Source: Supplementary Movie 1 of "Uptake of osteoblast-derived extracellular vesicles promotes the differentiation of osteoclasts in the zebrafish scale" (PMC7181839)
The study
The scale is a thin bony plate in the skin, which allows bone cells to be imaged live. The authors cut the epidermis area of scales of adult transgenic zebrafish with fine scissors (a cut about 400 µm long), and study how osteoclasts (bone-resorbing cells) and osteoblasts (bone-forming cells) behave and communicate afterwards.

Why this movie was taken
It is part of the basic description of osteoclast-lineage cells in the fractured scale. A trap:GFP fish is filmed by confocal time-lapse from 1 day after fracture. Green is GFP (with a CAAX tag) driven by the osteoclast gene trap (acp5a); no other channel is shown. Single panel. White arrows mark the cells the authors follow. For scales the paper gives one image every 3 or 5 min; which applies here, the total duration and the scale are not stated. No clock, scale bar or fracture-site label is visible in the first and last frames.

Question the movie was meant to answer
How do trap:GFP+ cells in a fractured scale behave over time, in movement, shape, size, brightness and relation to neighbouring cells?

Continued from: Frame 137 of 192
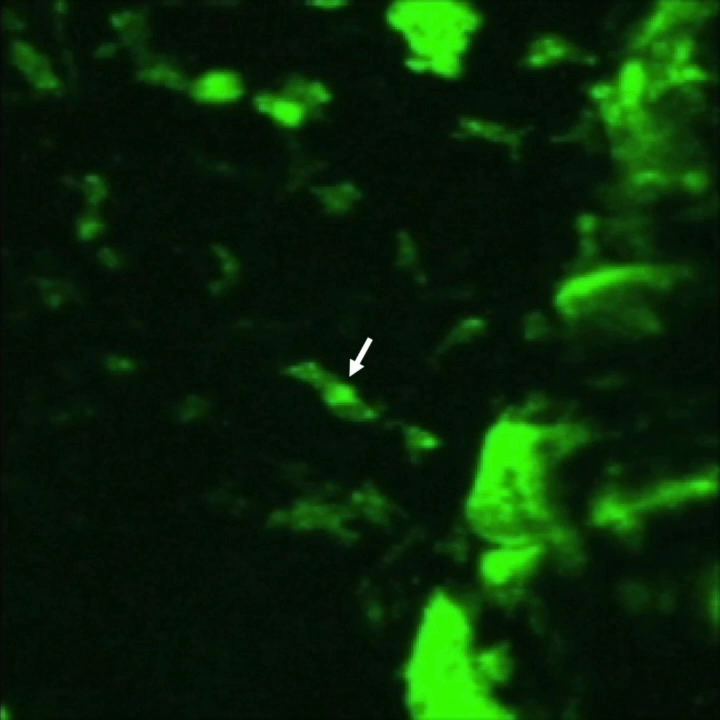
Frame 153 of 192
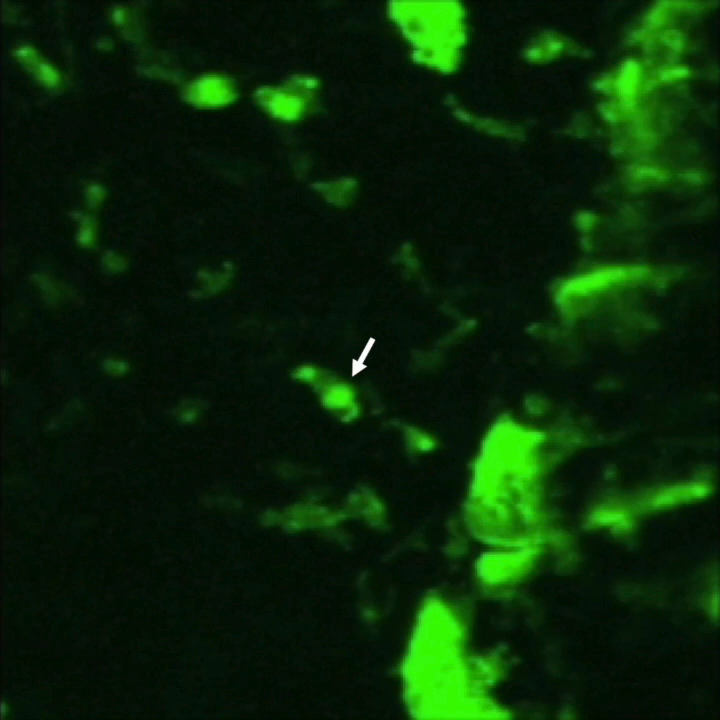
The joined trap:GFP+ pair is compacting from both ends. Over two acquisition steps the far taper first gathers into a small bright knob; then the second body loses its dim point and shrinks to a short, bright-rimmed curl against the rounder, brighter oval. Contraction has probably pulled membrane toward the centre, concentrating GFP already made. A second body is now hard to recognise, which suits completed fusion better than before, though one cell tucked against or beneath the other would look similar, and slightly sharper focus may exaggerate the change.

The third cell keeps its polarity toward the large osteoclast-like body, but only faint strands remain between it and the shrunken pair.

Neighbours remodel in opposite directions: a curved cell becomes branched, a club-shaped one thins into an angled rod, and the forked one smooths into a long arc. The large osteoclast-like body stays anchored while its side veil dims, and the cleft below it persists, supporting separate bodies there.

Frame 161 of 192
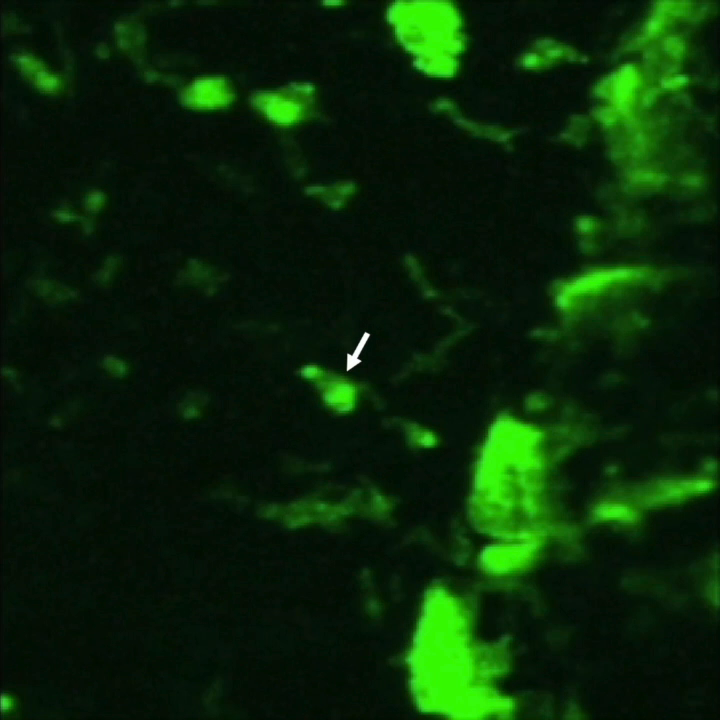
The joined trap:GFP+ pair has completed another step of compaction. The bright-rimmed curl, the last recognisable trace of the second body, is gone, leaving a smooth, bright oval with a short neck and a small knob that has drawn slightly closer. The outline has shrunk by about an eighth while total signal fell only about 5%, so the second cell's membrane has probably been absorbed into, or pulled against, the first, perhaps by cortical contraction. This is the most fusion-like outline so far, but a tucked-in cell could look the same, and neither nuclei nor content mixing can be seen. The tether to the third cell has now parted: a dark gap lies between two faint stubs, and the third cell has shrunk slightly without following the second body into the oval.

Contacts are also forming elsewhere: the two lobes below the pair now make one lacy band, although they have been farther apart before, and a stretched cell above nearly meets an angled neighbour that has become longer and thinner. A two-lobed cell has sprouted a side arm.

The cleft beneath the large osteoclast-like body has narrowed but persists. The large bodies shifted together without much reshaping, which suggests tissue drift rather than migration.

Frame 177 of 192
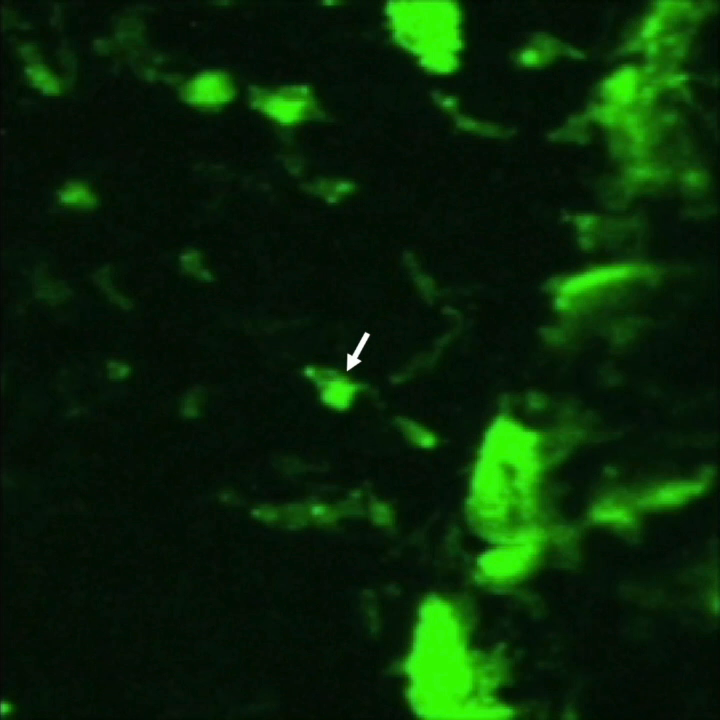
The joined trap:GFP+ pair remains one compact unit through two more acquisition steps, and no separate second body has re-emerged, which mildly favours fusion over two cells briefly tucked together. It has started probing again: the smooth oval becomes angular, the knob dims and narrows into a pointed arm joined to the body by thin membrane, and a short spike points toward the third cell. Compaction was therefore not an end state, and actin-driven protrusion has probably resumed. Content mixing remains untested. The third cell stretches into a teardrop, tail toward the pair and bright end still toward the large osteoclast-like body, touching neither clearly.

The lacy band below thins and gathers bright spots, perhaps folded membrane or vesicles, while the two-lobed cell flattens and then contracts into one bright oval. A dim wedge beside the ragged osteoclast-like mass, on the far side of the forked cell, spreads broadly against it again; a similar wedge adjoined this mass several images ago, so this is a renewed contact or the mass's own thin margin. The large bodies stay anchored, and the cleft persists on one side.

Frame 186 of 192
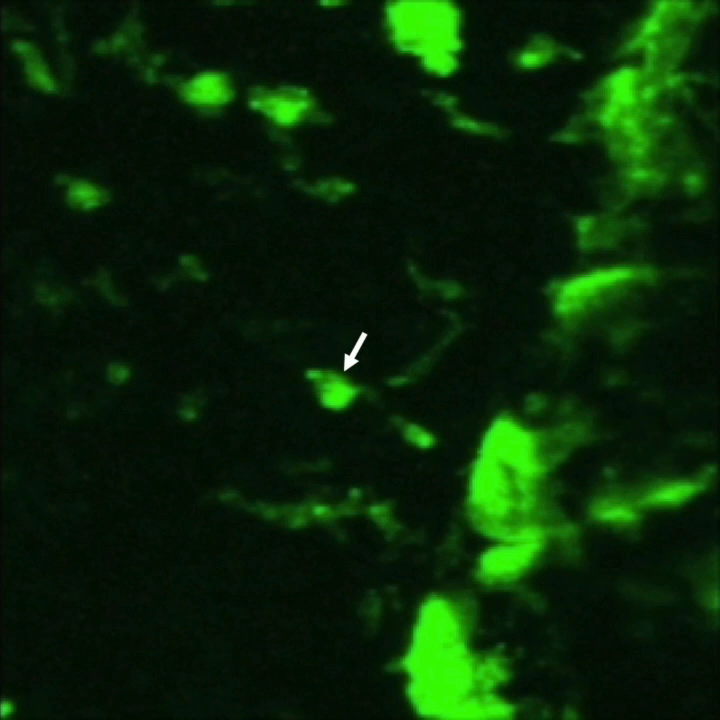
The joined trap:GFP+ unit stays compact through another acquisition step, and the protrusion it had restarted does not develop into travel. Its arm is now shorter and blunter, the spike toward the third cell has faded to a faint trace, and no second body reappears. That again mildly favours fusion, though a tucked-in cell is not excluded. The third cell shortens slightly while its bright end still faces the large osteoclast-like body, so this polarity persists without producing contact.

Neighbours keep probing. The lacy band below sends a thin strand out to a dim spot that had seemed separate, while its other end becomes ragged, which suggests linked thin cells or one branched cell. The stretched cell above bends into an L, but a gap still separates it from its angled neighbour. A compact cell farther away shifts slightly and leaves a short tail, probably a small step by rear contraction.

The large bodies remain anchored. The dim wedge still adjoins the ragged osteoclast-like mass and has brightened at its tip, without visibly merging; it may be that mass's own margin.

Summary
From one day after the cut, the scale holds two kinds of trap:GFP+ cells: large, bright, probably mature osteoclasts that stay anchored, and small, dim, precursor-like cells that constantly extend and retract processes. Each image is held for eight movie frames, so the 192 frames are 24 images spanning about 69–115 min at 3 or 5 min each; the true interval is not stated.

Two followed small cells begin separate (frame 1), approach through changes in both (frames 17–33), and appear joined by frame 49. Their link then persists in every image. It beads at frame 129, becomes spindle-shaped at frame 137, and compacts into one bright body by frame 161. Protrusion resumes at frame 177, with no second body visible by frame 186.

Actin protrusion and myosin contraction probably drive these changes. The authors describe the event as fusion into a bright osteoclast, and the sequence fits that. The large bodies keep their places but are not inert: the upper cluster briefly reaches a dim neighbour with a strand (frame 25), lets go by frame 33, and later draws in its lobes.

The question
The movie answers this partly. It shows clearly that small trap:GFP+ cells change shape between successive images but mostly travel little, while large ones remain anchored (frames 1, 49, 89, 137 and 186). Contacts differ in kind. The upper cluster's strand lasts about one image. The third cell's faint thread to the pair is clearest at frames 57 and 105, weakens between, and has parted by frame 161, never becoming broad. The followed pair stays broadly joined from frame 49 and becomes one compact unit by frame 161. This is the best evidence for fusion, but without nuclei, content mixing or depth, close adhesion or overlap remains possible.

The pair brightens in two ways. From frame 1 to frame 105 total signal rises about 1.7-fold, which contraction alone cannot explain. From then to frame 186 the total stays nearly level while the outline shrinks by about a third, as expected from concentration of existing membrane. The early rise could be membrane entering focus or new GFP. A steady bright oval nearby argues against a change across the whole image, but the third cell also brightened, so the rise is not specific to joining and does not by itself show increased trap expression.

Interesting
First, a thin tether to the third cell fails while a broad contact lasts, so contact breadth may matter for fusion. In cultured human osteoclasts, about 45% of fusions went through broad contact surfaces and only about 7% through tube tips (PMC6221100). Confidence is moderate for the difference here, low for the mechanism. Tracking many contacts in differently coloured precursors with nuclear labels, with and without loss of the fusion protein DC-STAMP, would test it.

Second, the third cell keeps its brightest membrane toward the large osteoclast-like body in every image from frame 57, yet never reaches it. It may sense a local cue, or the bright side may simply be its thicker cell body. Confidence is moderate for the polarity, low for its meaning. Actin and nuclear reporters, plus ablation of the large cell, could distinguish these.

Third, a second, unmarked union may occur: a slim process beside a bright oval shortens, meets it by frame 65 and is part of a larger, knobbly oval by frame 73. It could be another cell fusing or the oval's own process withdrawing. Confidence is low; separate colours for neighbouring cells and nuclear labels would decide.

Fourth, the pair's compaction is followed by renewed protrusion (frame 177), so a merged unit may stay exploratory instead of immediately spreading on bone. Confidence is moderate for the shape change, low for its meaning. Longer three-dimensional imaging with labelled mineral and an acidification probe would show whether it later attaches and resorbs.

